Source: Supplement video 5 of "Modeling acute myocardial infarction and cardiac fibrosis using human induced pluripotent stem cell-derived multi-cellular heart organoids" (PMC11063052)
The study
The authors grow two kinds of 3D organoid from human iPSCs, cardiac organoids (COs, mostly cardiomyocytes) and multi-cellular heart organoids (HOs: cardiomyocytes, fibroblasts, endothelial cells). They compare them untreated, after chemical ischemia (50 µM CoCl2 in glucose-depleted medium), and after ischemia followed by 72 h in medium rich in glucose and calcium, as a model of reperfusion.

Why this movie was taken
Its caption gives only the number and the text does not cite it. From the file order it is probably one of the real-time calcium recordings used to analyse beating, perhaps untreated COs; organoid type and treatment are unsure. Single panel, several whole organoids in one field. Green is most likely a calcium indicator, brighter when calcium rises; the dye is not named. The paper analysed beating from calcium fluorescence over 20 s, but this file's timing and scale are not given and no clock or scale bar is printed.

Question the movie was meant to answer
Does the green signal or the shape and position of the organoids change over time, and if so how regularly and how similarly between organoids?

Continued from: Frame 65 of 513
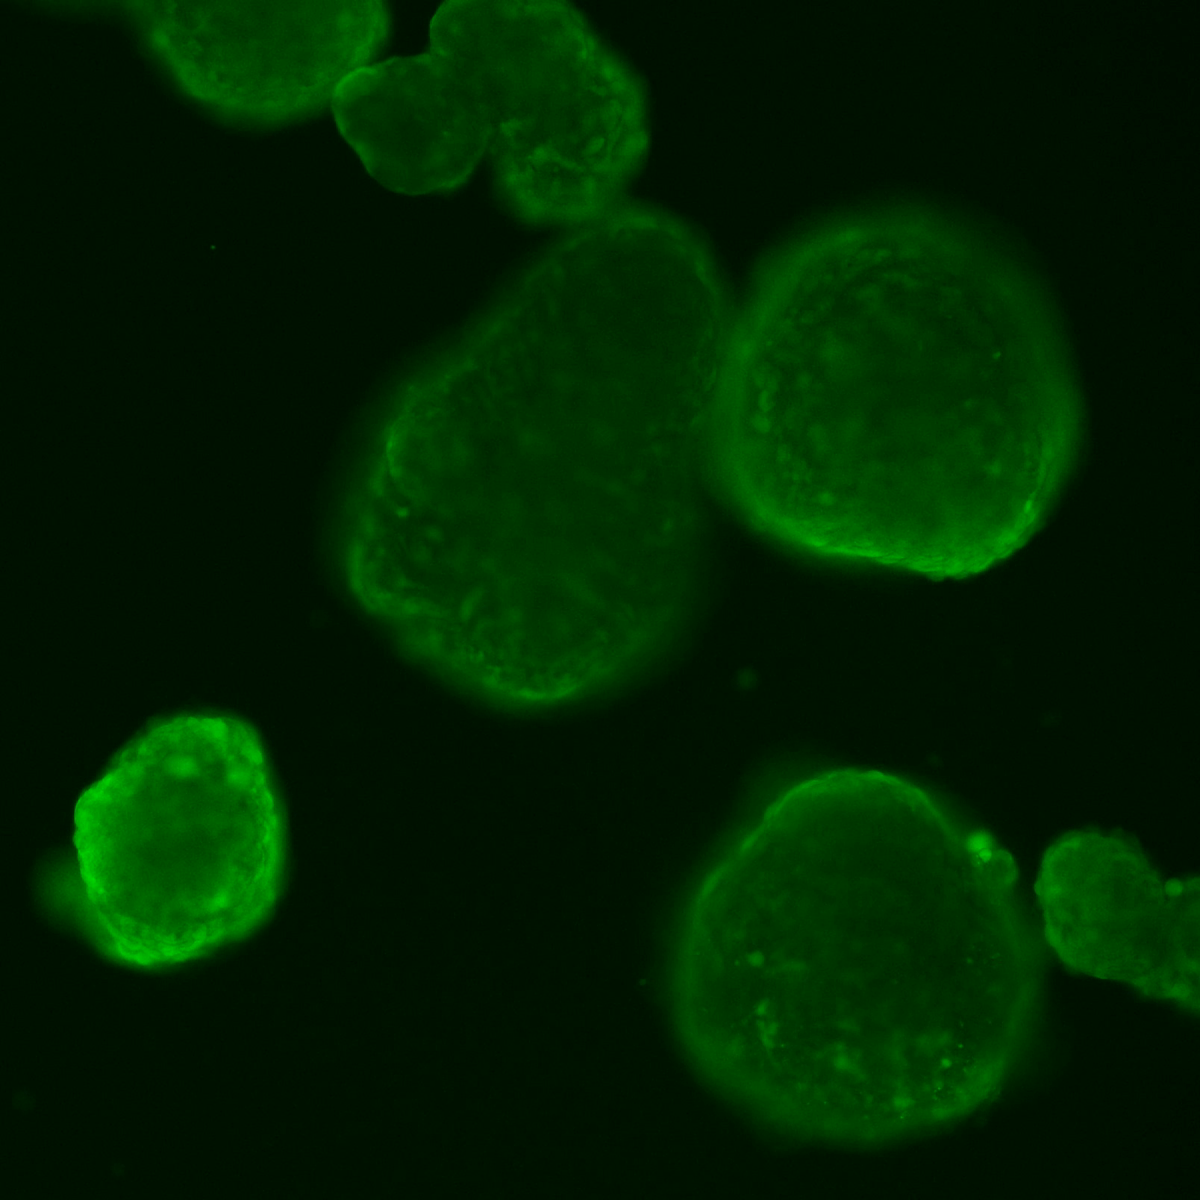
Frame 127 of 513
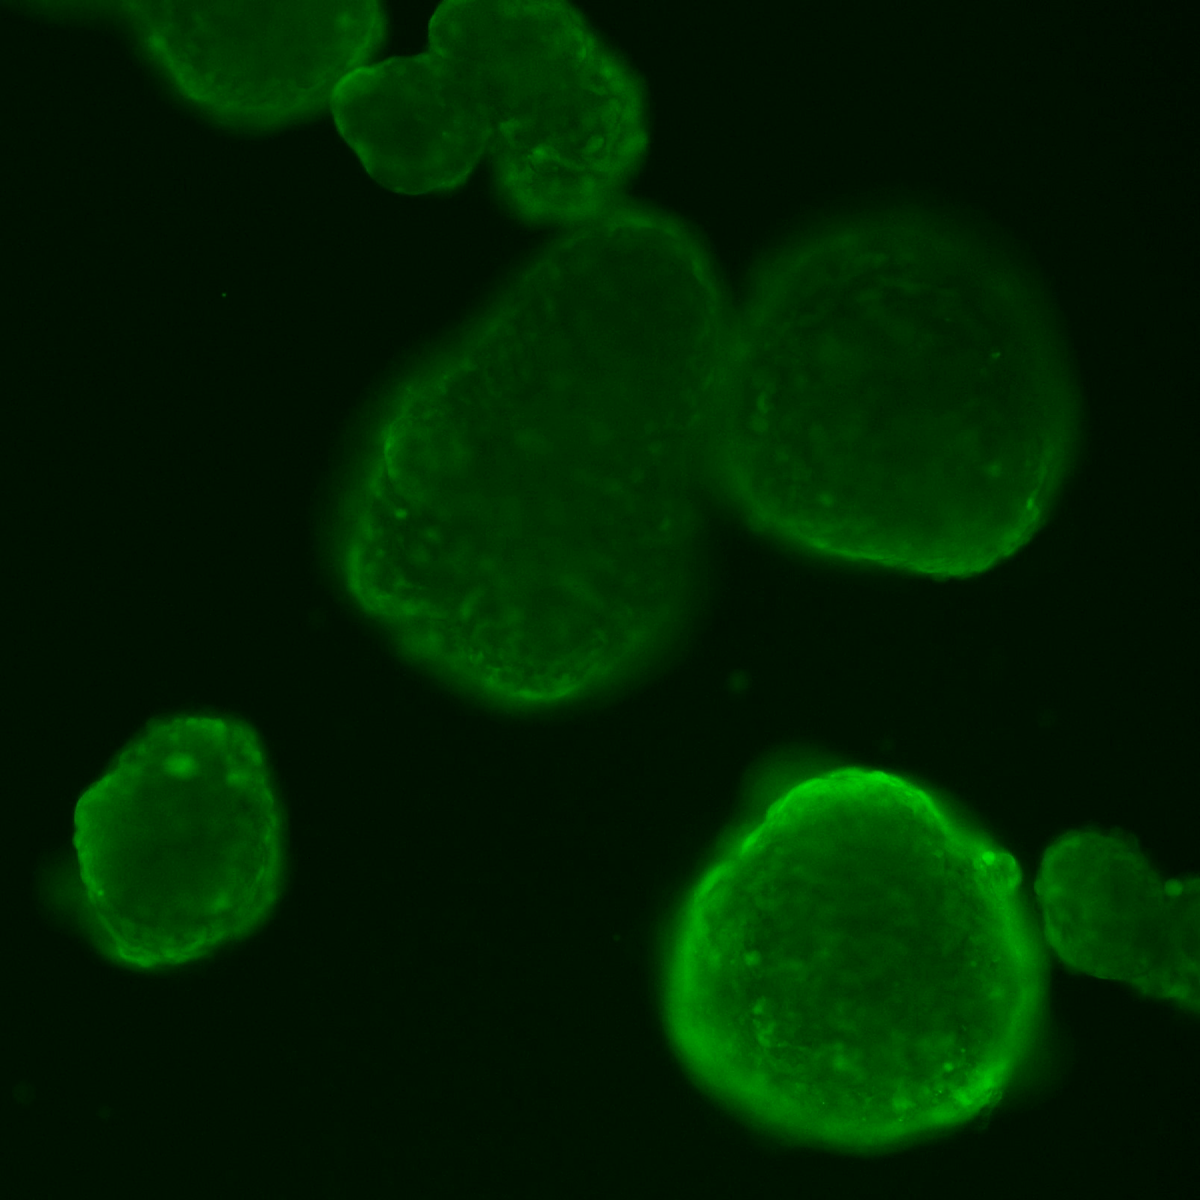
The organoids keep pacing themselves, but their reliability differs. The large lower one starts beats at frames 67, 96 and 125, holding a cycle of 29 frames. The lobed one beside it fires at 85 and by 117, close to the same period, and each time the large one follows about 8 to 11 frames later, as it did after 27 and 56. Equal periods with a fixed lag could mean slow coupling, since their blurred margins meet just out of focus, or two similar pacemakers by chance.

The elongated organoid fires again at 117, about 68 frames after its last beat and mainly along the same free flank, so slow local pacemaker cells probably drive it.

The round organoid fires at 91, keeping its 35-frame interval, and again by 107, only about 16 frames later. That early beat precedes the elongated one's by several frames, so the elongated neighbour did not trigger it; an irregular pacemaker is likelier, and an influence in the opposite direction cannot be excluded.

The round cell at the bud fades to its starting level by about 107, ending a rise of some 60 frames that spans two beats of its host.

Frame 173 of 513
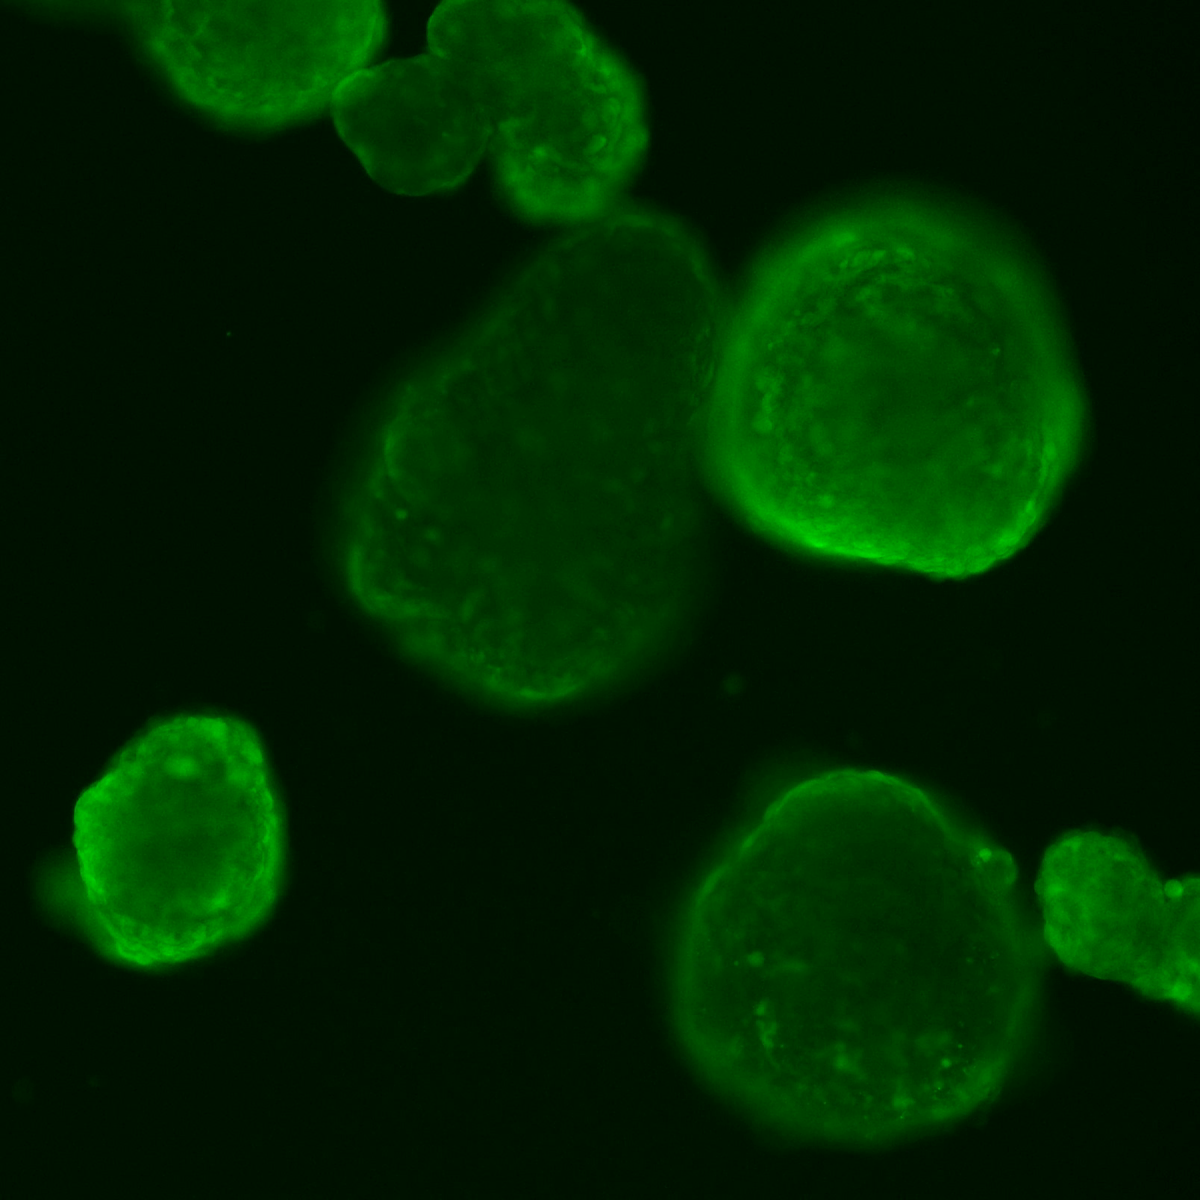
The round organoid has an unreliable pacemaker: after closely spaced beats near frames 91 and 107, it stays quiet through 169 and then fires strongly throughout from 170. No transient appears in between, so this is a true pause of about 63 frames. It could reflect suppression of its pacemaker cells after the early beat, or simply variable automaticity. The elongated neighbour stays dim as the round one fires, so this beat probably arises in the round organoid itself, and it has not visibly crossed the contact.

Others keep steadier time. The large lower organoid repeats at 154, again 29 frames on, and its lobed neighbour fires near 141 and 172, so the large one still follows it by roughly 11 to 13 frames. The small isolated organoid fires from about 141 and 170, compatible with its 26–28-frame cycle, and the lobed one touching the elongated organoid keeps about 16, at 139, 154 and 170. Several organoids are active together now, most likely because different periods have drifted into overlap.

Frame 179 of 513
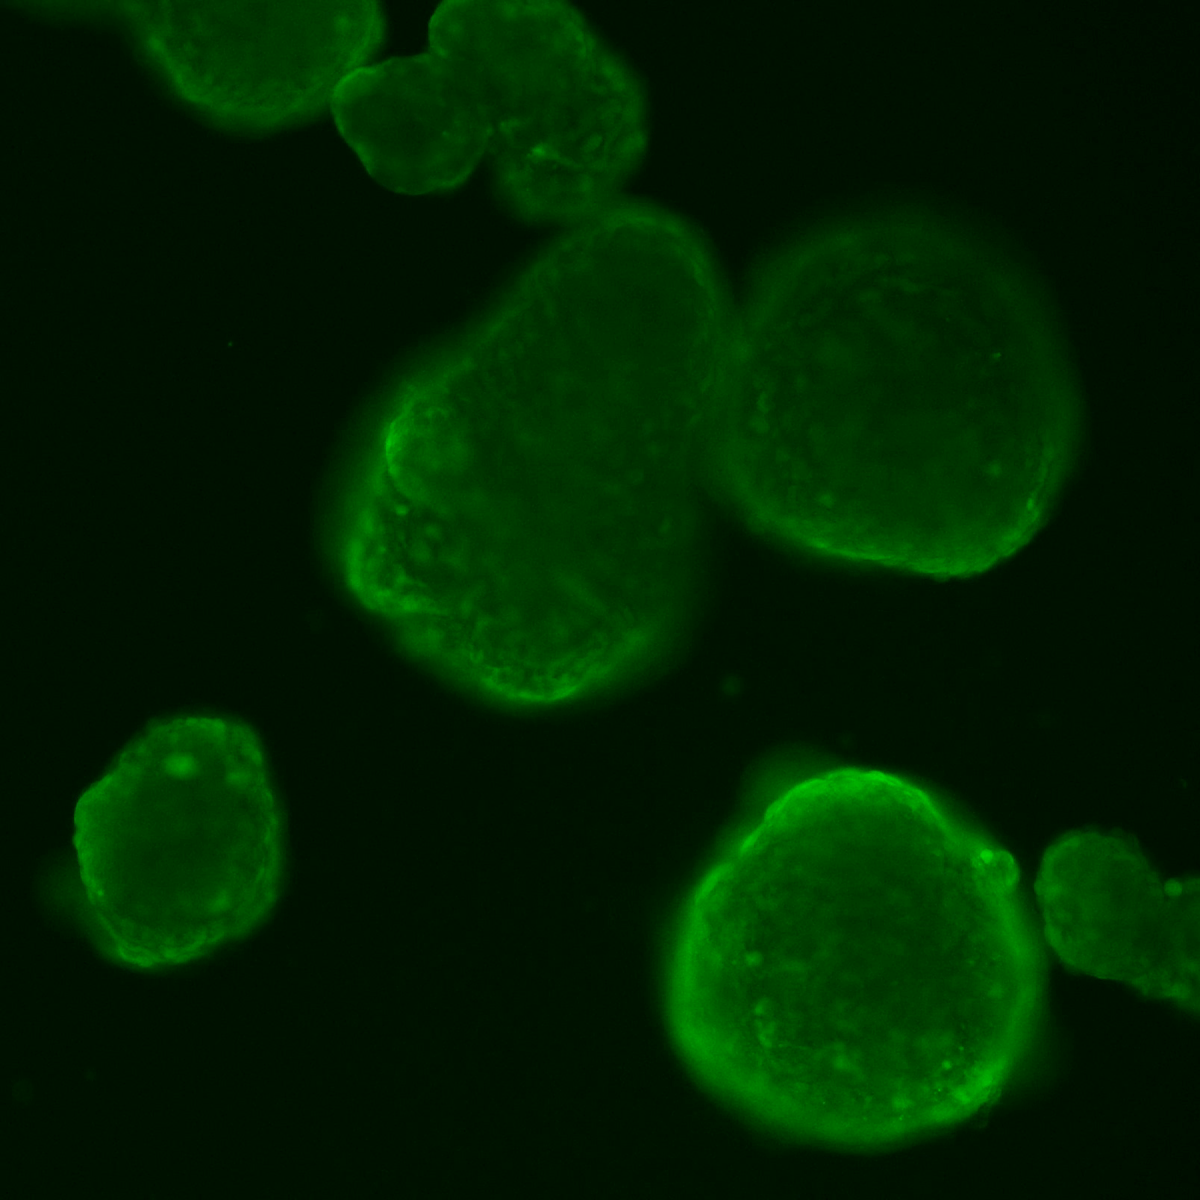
The elongated organoid fires again, about 61 frames after its beat at 117 and close to the earlier 68-frame interval, which supports a slow but fairly regular pacemaker of its own. It is still dim at frame 176 and bright by 178, again most strongly along the free flank. The round organoid began its beat about eight frames earlier, at 170, and is already near rest by 178. The elongated one led near 49 and the round one led near 107 and again now, so neither seems to be a fixed driver, though slow conduction or a mechanical trigger across the contact remains possible. The elongated organoid's narrow end is first tugged toward the round one, about 175, while that neighbour is contracted and before the elongated one fires. When the elongated one does fire, the end moves back and toward its own body, as expected of its own shortening.

The large lower organoid fires in the same two-frame window without touching it, so their coincidence is probably chance. This beat comes about 24 frames after 154, a little early for its 29-frame cycle, and follows its lobed neighbour's beat as before. The other active organoids clear calcium toward rest.

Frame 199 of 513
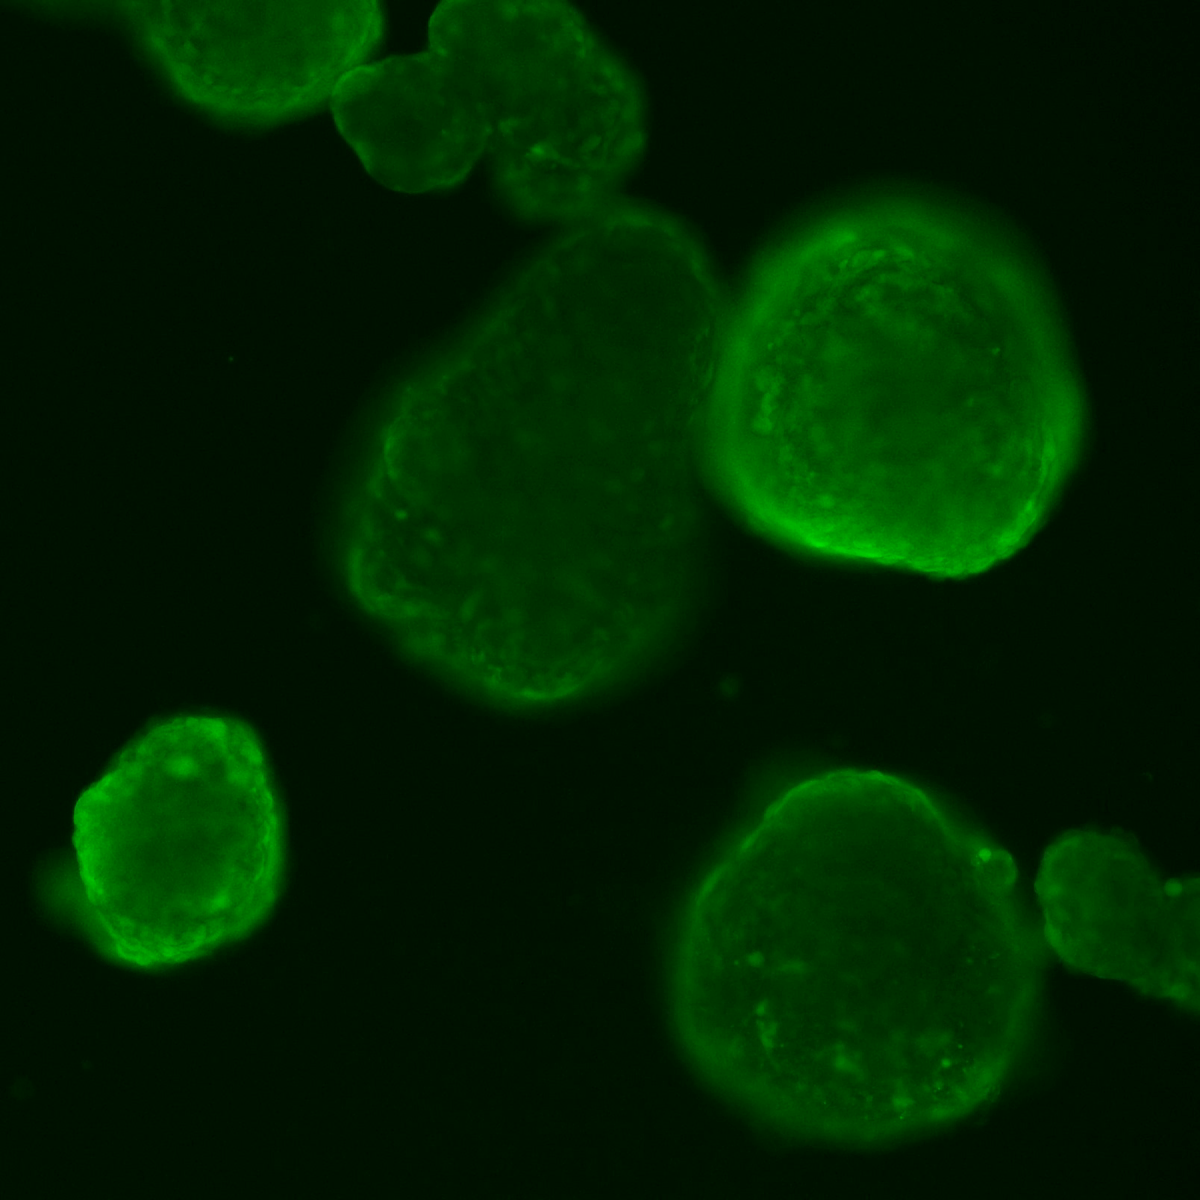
The round organoid fires again about 26 frames after its beat at 170, between its 16-frame and 35-frame intervals and far from the 63-frame pause. Variable automaticity in its own pacemaker cells is the likeliest reason, since its elongated neighbour has been decaying and stays dim. It is at rest until frame 195, part-way up throughout at 196 and higher at 198, so calcium can build over two successive images rather than one.

The large lower organoid peaks about frame 185 and is near rest by 193–196, an ordinary clearance of eight to ten frames. Its long bright phase from 178 is one image standing still until 184, so the beat began somewhere in that span, 24 to 30 frames after the last, which still fits a 29-frame cycle.

Others keep time. The lobed organoid touching the elongated one fires at 185, fitting its 16-frame cycle, and the small isolated one fires at 198, about 27 frames on. The upper-edge organoid starts at 193, about 21 frames after 172, and is already falling by 199.

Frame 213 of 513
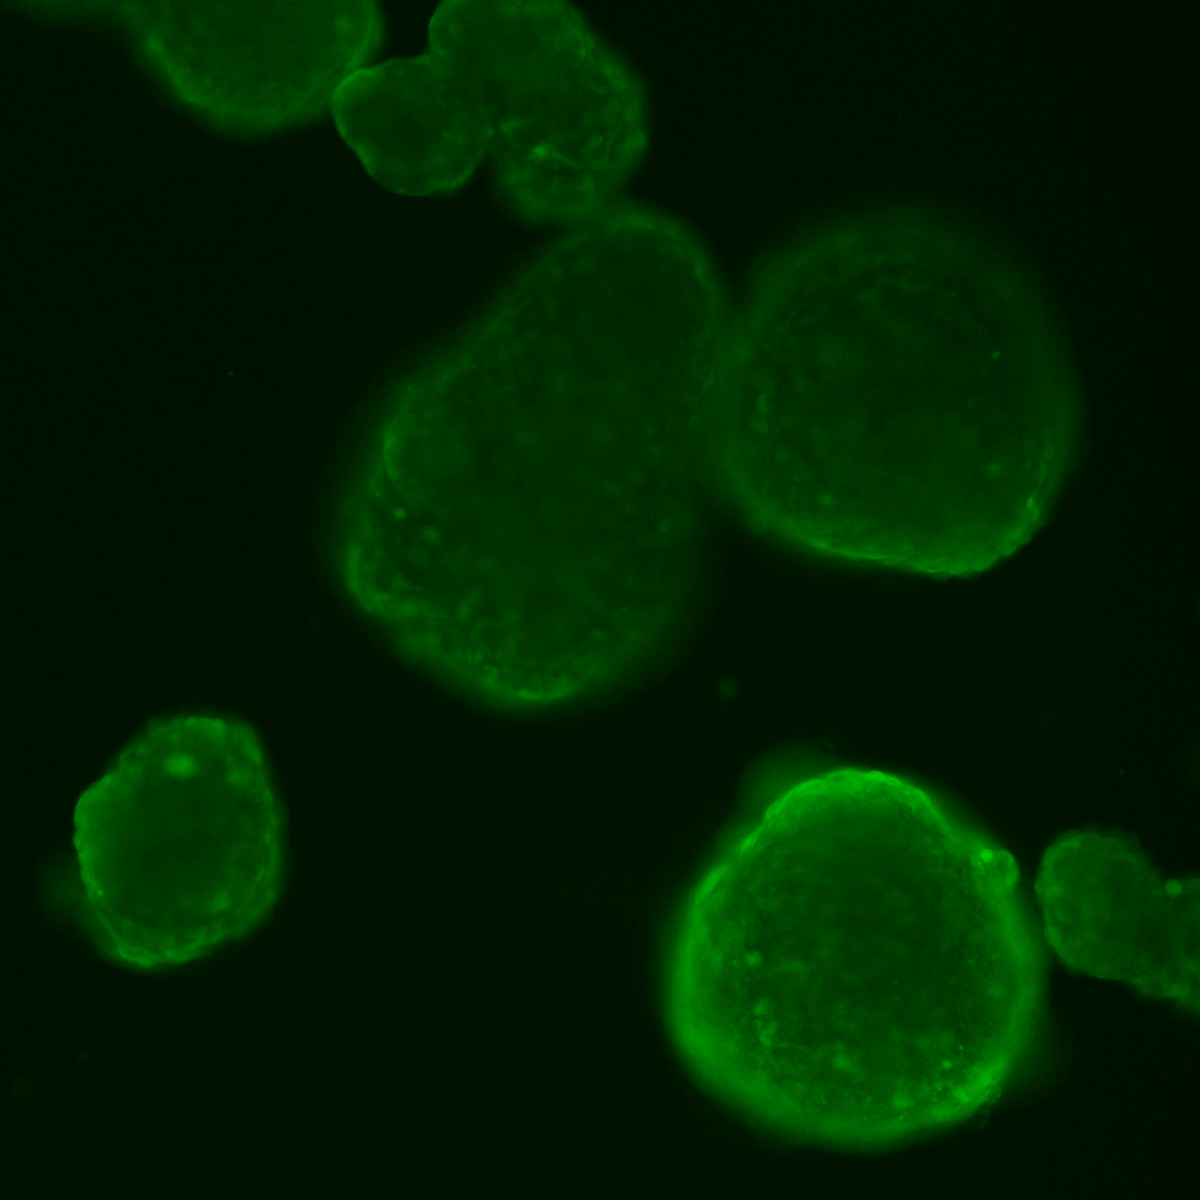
The round organoid clears its calcium between frames 199 and about 207, slightly faster than the ten frames seen before, and its elongated neighbour stays dim throughout. Neither this full beat nor the next one from the elongated organoid's lobed neighbour crosses into it, so weak or absent electrical coupling at these contacts still fits best.

That lobed neighbour is bright again by 201, keeping its cycle near 16 frames, while the small lobe joined to it again barely responds, perhaps because it holds few active cardiomyocytes. The lobed organoid beside the large lower one also fires at 201. The upper one is near rest by 208, as is the small isolated organoid, but the other lobed one still holds over a third of its rise, again clearing more slowly.

The large lower organoid rests until 211, then lights its flanks and cap together by 212. This is once more 11 frames after its lobed neighbour, the lag seen at 27–38, 56–67 and 85–96. An order kept over so many cycles makes slow coupling between these two more plausible, either by delayed conduction through tissue below the focal plane or by mechanical pull, although two pacemakers of equal period remain possible.

